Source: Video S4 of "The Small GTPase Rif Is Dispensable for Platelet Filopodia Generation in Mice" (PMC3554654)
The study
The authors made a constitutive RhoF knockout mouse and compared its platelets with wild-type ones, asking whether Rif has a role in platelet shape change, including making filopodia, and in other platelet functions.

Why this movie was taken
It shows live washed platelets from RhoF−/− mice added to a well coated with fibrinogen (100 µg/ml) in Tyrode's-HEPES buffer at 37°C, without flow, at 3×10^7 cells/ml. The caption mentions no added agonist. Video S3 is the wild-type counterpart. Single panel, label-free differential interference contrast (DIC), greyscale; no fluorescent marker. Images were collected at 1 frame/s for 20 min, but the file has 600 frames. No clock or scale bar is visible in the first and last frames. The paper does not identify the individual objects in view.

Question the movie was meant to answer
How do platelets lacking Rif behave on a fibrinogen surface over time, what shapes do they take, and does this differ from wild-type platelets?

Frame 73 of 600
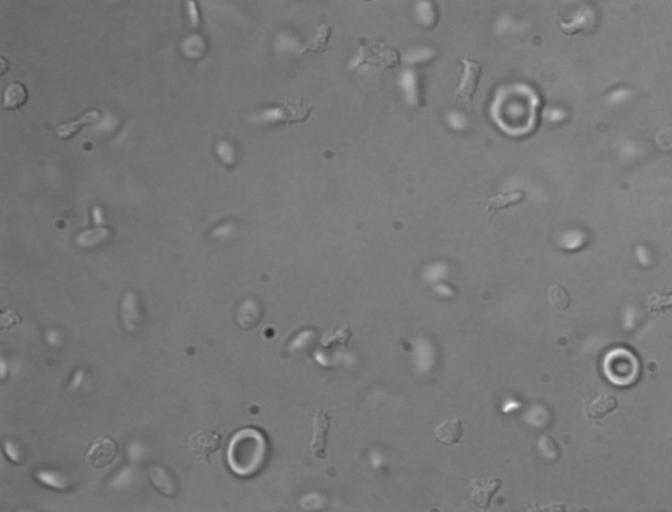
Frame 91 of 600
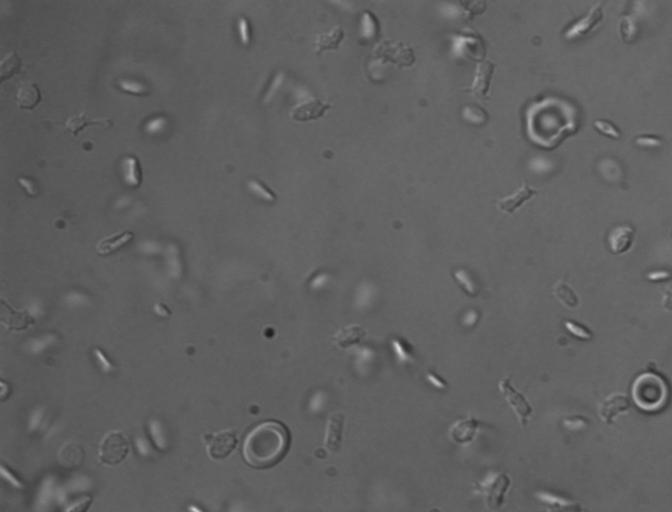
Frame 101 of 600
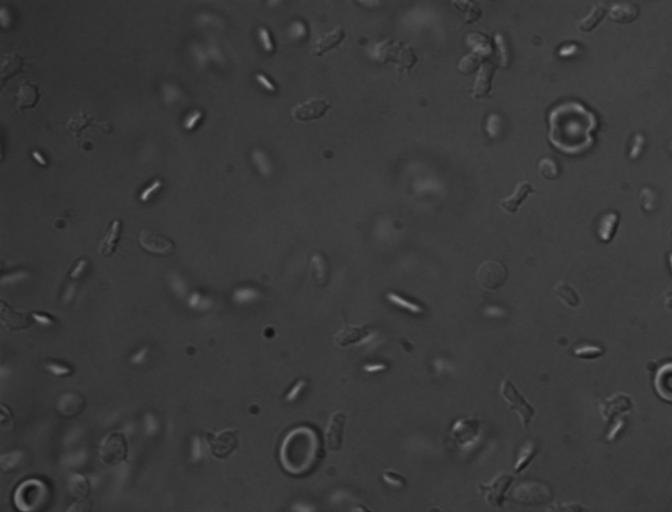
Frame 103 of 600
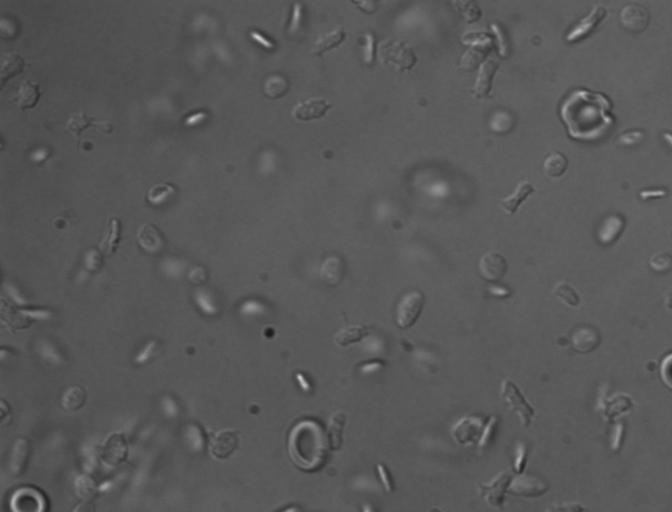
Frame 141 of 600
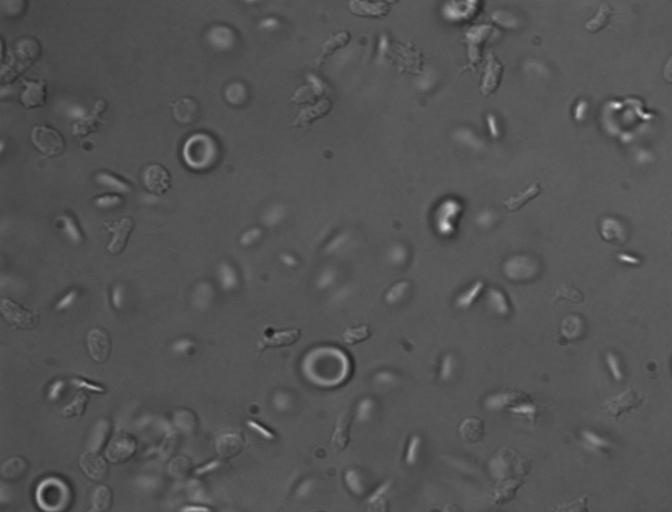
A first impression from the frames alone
Landing orientation may set the delay: rods captured edge-on deform within several frames, face-on discs wait tens of frames. Seen: platelets arrested as slim rods show points or spikes roughly 5-10 frames after being held. Three platelets that first lie as rounded or oval face-on discs keep a nearly smooth rim for about 40-50 frames before becoming angular or star-like. The notes report variable delay but do not link it to posture. Established: the resting disc has a microtubule coil at its rim and a spectrin-actin cortex. Inference: rim-first contact could load integrin bonds on a small, highly curved area, or tug on the marginal coil, and so cross the signalling threshold sooner than a flat face. Few cells were followed, and rod versus disc is judged only from DIC outline.

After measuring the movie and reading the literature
Landing posture not shown to set platelet delay
Platelets landing on fibrinogen begin to change shape after very different delays, and in 38 scored landings those arriving on edge were not reliably quicker than those arriving flat; 18 of 27 edge-on arrivals tipped flat before any protrusion appeared.

Platelets settling on fibrinogen without flow were said to fall into two groups: those caught on edge, which deform within several frames, and those lying face-on, which wait tens of frames. I checked the named cells, then a larger set in this movie (RhoF-/-) and its wild-type counterpart.

The short delays are real: all four named rods show points 2-7 frames after fixed contact. But only one of the four is a clear edge-on landing; two were grey ovals just before they spiked. None of the three discs simply landed flat and waited. The far-right one keeps tumbling, moving about 3 px per frame. The upper-right one was edge-on at frame 284, so by landing posture it belongs with the rods, yet it waited about 50 frames. The third arrived oblique.

Across the two movies 27 captures landed edge-on (median delay 11 frames) and 11 face-on (median 16); 13/27 versus 5/11 deformed within 10 frames (Fisher p=1.0; log-rank p=0.72). In this movie the direction is reversed (9 versus 6 frames). An automated contrast index separates the postures (p=0.0002) but not the delays. The sample would probably have caught the large difference proposed (simulated power 0.91), but not a twofold one (0.36).

What the movies do show is tipping. Of 27 edge-on landers, 18 fell flat before protruding, including all 10 that waited 20 frames or more; only 4 of 13 fast ones did so. That could be mere opportunity, since long waiters have time to fall, or a real effect of staying on edge. I therefore compared protrusion rates by current posture at equal age. Pooled, there is no difference (0.059 per edge-frame, 0.038 per flat-frame, p=0.55), nor in this movie (p=0.52). The wild-type movie alone goes the other way: 9 events in 148 edge-frames versus 10 in 356 flat-frames, p=0.023, uncorrected. It fades when posture is read two or three frames before the event (p=0.28-0.34), as would happen if early filopodia hold a platelet on edge, but I cannot separate these.

So landing posture is not shown to set the delay; a weaker effect of posture held afterwards stays open. Rim loading of integrins or the microtubule coil is untested. The source paper reports only equivalent timing between genotypes and fixed-cell shapes or flow counts. The nearest opened study already shows filopodia before immobilisation on fibrinogen, without orientation. Limits: scoring by eye to about three frames, not blind to posture, few face-on landings, uncertain frame time, no height information.

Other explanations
(1) Modest real effect of posture, at landing or while held: for, S3 current posture p=0.023 and 8 v 1 events in the first 10 frames; against, S4 reversed (2 v 7 events in the first 10 frames), the S3 link fades when posture is read 2-3 frames before the event, several subsets were tested without correction. Face/edge delay ratio 0.79, bootstrap 0.36-1.68 with censored times treated as observed. Simulated power 0.91 for 10 v 45 frames, 0.36 for 15 v 30. About 12%. (2) Reverse causation: early filopodia pin a platelet on edge while quiet ones fall flat. For: loss of the S3 link with lag, and spiked cells holding or regaining edge posture (S4 141-160; S3 115-127). Against: quiet edge-on S3 cell at 185-198. About 12%; can act alongside the main explanation. (3) Hovering: true of the far-right tumbling cell, possible for the upper-right disc, which dims from 0.23 to 0.12; most other waiting discs are as still as spiky cells. DIC gives no height. About 4% as a general cause. (4) Rim contact triggering integrin or tugging the microtubule coil: untested, nothing here images it. About 2%.

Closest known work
Nearest, PMC7281675 (opened): live DIC/IRM of platelets on fibrinogen and collagen IV; filopodia appear within seconds of nearing the surface, while platelets still move and before stable attachment. Same: protrusion can precede fixed capture. Differs: no orientation scoring. What is left as new here is only a null count of delay by landing posture. PMC4084525 (opened): model of platelets flipping on a VWF wall under shear; no protrusion timing. PMC13056125 (opened): tangential force on sliding discoid platelets activates integrin more than rolling spheres; under applied force, drug-rounded cells. PMC5852038 (abstract only): compression activates integrin on diabetic discoid platelets. PMC5860797 (abstract only): marginal-band shape model. No paper found in the searches run tests landing orientation against protrusion delay without flow.

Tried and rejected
Texture-energy detection gave over 400 mostly false events per movie, replaced by a local temporal-correlation onset detector and re-centred crops. Ghosts of red cells and filopodia of already adherent cells were discarded by eye. S4 cells already in view when focus returned at 52 (two face-on discs, angular near 60-62) were left out because landing was not seen; as face-on cells with short delays they would, if anything, add to the null. Crowded late frames were not used, except the named 464-518 cell. Defocus exclusion, jitter, log-rank and merging oblique with edge-on left the first-posture null unchanged. A first hover measurement failed on a software error and was redone.

